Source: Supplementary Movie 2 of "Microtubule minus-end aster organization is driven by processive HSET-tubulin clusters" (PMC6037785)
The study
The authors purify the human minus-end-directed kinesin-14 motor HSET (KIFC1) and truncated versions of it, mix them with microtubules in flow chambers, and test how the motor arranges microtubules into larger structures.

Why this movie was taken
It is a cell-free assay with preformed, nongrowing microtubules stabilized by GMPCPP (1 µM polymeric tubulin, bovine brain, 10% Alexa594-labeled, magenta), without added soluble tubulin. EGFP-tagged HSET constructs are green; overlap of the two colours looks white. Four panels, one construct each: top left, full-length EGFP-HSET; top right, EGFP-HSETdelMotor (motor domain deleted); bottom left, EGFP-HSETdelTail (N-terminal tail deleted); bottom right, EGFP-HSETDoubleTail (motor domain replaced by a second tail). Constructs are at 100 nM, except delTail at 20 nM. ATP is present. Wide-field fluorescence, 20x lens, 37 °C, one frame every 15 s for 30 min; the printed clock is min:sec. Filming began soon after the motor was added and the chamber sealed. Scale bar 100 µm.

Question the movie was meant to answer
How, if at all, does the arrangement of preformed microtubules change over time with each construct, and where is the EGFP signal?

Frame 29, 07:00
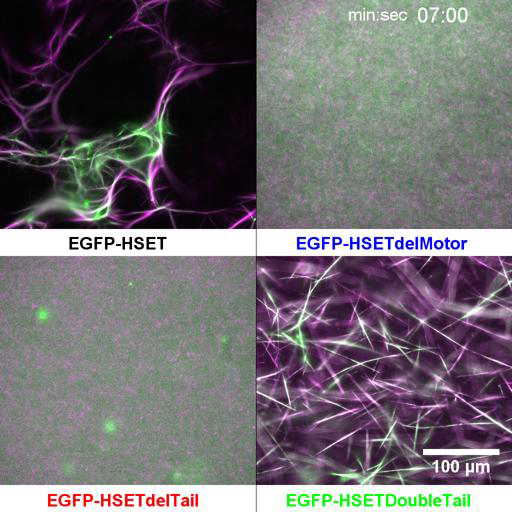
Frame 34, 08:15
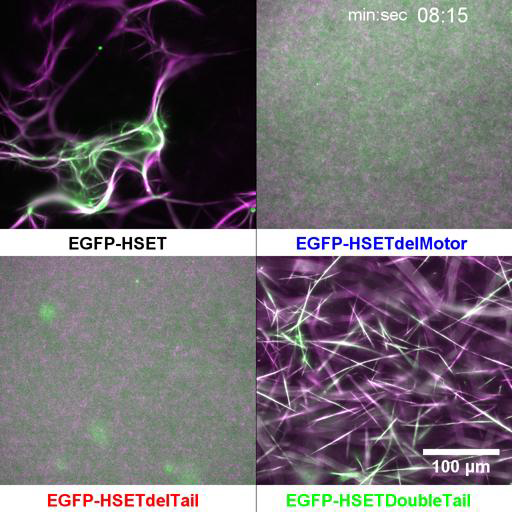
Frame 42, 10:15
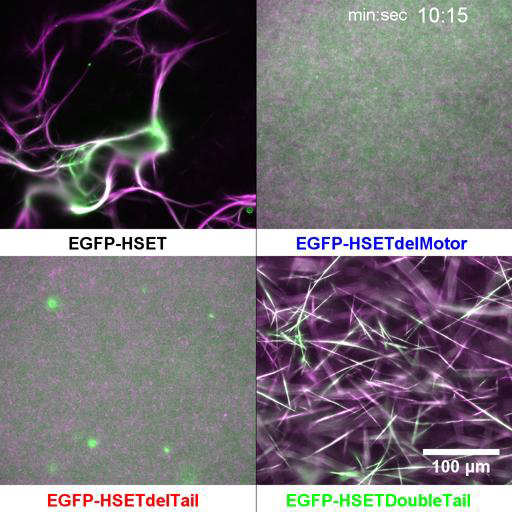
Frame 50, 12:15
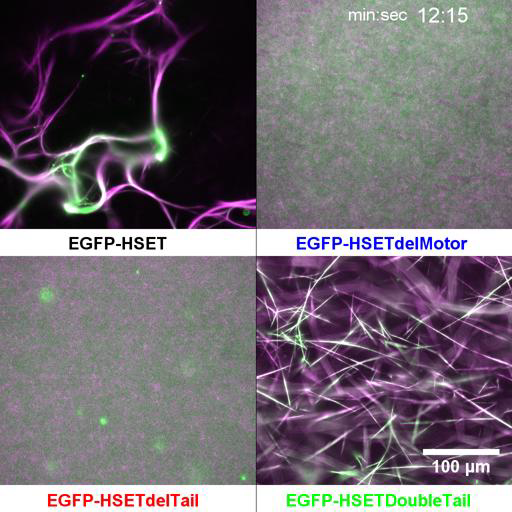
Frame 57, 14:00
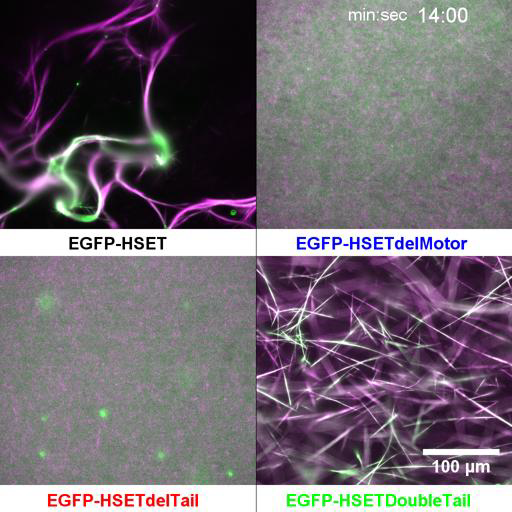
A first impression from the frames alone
A contracting HSET network switches to yielding: the core stops shortening by about 07:00-08:15, then lengthens while other parts still pull and merge. Seen: until about 07:00 separated knots and outer foci converge. The core span then stalls. From 12:15-14:00 the core's upper span, the right-hand cable and later the diagonal strand lengthen while neighbouring bundles keep zippering. The network never reaches a compact mass. Inference: contraction in this motor-tail network is a local tug-of-war, so once a few thick cables remain the strongest arms stretch the weaker ones and crosslinked overlaps flow. Flow, tilt and pulls from outside the field are alternatives.

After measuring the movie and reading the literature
Shrinking motor network stalls, then a cable stretches
In the one filmed field, a network of ready-made microtubules and the motor HSET shrinks for about seven minutes and stalls, and then one thick cable slowly more than doubles in length and thins; what drives the stretching was not tested.

This is one field, seen in two movies of the paper, and the cause of the stretching cannot be tested: there is no ATP removal, depth imaging, tracer or second field.

When full-length HSET is mixed with preformed microtubules, the network pulls together without forming an aster. The first reader said contraction stalls at about 7-8 minutes and parts then lengthen. That is there. Flow divergence is clearly negative for about nine minutes and near zero afterwards. The green core narrows from 155 to 121 px by 06:00 and then holds, at 122-129 px. The core as a whole therefore stalls rather than re-expands; the lengthening is in its upper span and arms. The right-hand cable grows from 80 px at 12:15 to 187 px at 29:45, about 105 to 245 µm, while neighbours go on zippering.

The stretch is material, not only a change of view. In frames 86-108 two marks inside the cable separate from 59 to about 70 px, while the tubulin signal between them stays nearly constant and thins per length. The fork stays nearly still as the knot travels about 100 px. Tilt alone would need over 200 µm of depth. Some length does come from the knot paying out material and from merging with the arch.

The tug-of-war explanation is partly supported. The cable straightens as the knot leaves; the thick lower bundle moves with the knot; and strain is about twice as fast next to the knot as further up. Interior stretch stops after frame 100 while the end keeps going, which speaks against a cable that extends itself evenly. Against simple pulling, in the last four minutes the cable bows while still lengthening, though flow or defocus could cause that. Whether the strong arms shorten could not be measured, because they leave the field. The overall rate, 8.0e-4 per s, resembles 8.5e-4 for XCTK2 kinesin-14 bundles on GMPCPP microtubules; that is suggestive only.

Other conditions show no sustained positive divergence, but in the 2 µM tubulin panel some bundles also look longer late on, so specificity is not shown.

The paper prints this field at five times in Fig. 4a, describes bundling and sliding to a steady state within about 20 minutes, and plots contrast only to 20 minutes. Cable lengthening beyond 20 minutes shows that contrast misses slow flow. Extending kinesin-14 bundles are already published; contraction followed by cable stretch with HSET alone was not found in the papers read. It is a modest new case of a known behaviour.

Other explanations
Tilt or defocus: a constant 187 px cable appearing as 80 px would need about 220 µm of depth, more than a usual tape chamber (about 100 µm, general knowledge). Unlikely as main cause (5%), but focus changes, especially late.
Drift or uniform flow: the fork shifts about 10 px vertically while the knot moves about 100 px, so excluded. Flow gradients are not excluded; the green dot is on a thread and not a clean tracer.
Zippering or feed-in: the knot pays out material and the arch merges with the cable; part of the total length comes from this. It does not explain the M1g-M3 separation at conserved signal. The 2 µM panel shows how a sliding junction can mimic cable growth.
Pull from outside the field: very plausible and not separable here.
Bleaching or display scaling: cannot change lengths; other panels' red changes 3% or less.

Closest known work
Nearest: PMC11268426 (opened). Xenopus kinesin-14 XCTK2 with GMPCPP microtubules forms bundles that extend, thin and buckle, 8.5e-4 per s at 0% PEG. Same: motor class, stabilised microtubules, extension with thinning, similar rate. Left as new: human HSET, net contraction first, and one cable in a loaded network that stretches unevenly, in one field.
PMC9388136 (opened): HSET alone contracts docetaxel-nucleated networks and assists extension with KIF11; passages read report no late lengthening with HSET alone.
PMC9835929 (opened): kinesin-4 networks contract, self-tear, roughen; multistage, different motor.
PMC4764591 (opened): stabilised microtubules in extract contract to a final density and sometimes tear; dynein-driven.
PMC5992172 and PMC7082124 (abstracts only): tail slippage; theory of contractility reversal. Leads only.

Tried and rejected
Supplementary Movie 6 as a replicate: same recording. Late arch and diagonal traces jumped to other bundles. Marks M1 and M2 merged in tracking. Window velocities along the cable were too noisy alone. Green dot as flow tracer: attached, later out of focus. Optical flow near frame 103 failed. Uniform extension of the whole cable: rejected by marks. Uniform drift and pure tilt: rejected as main causes.

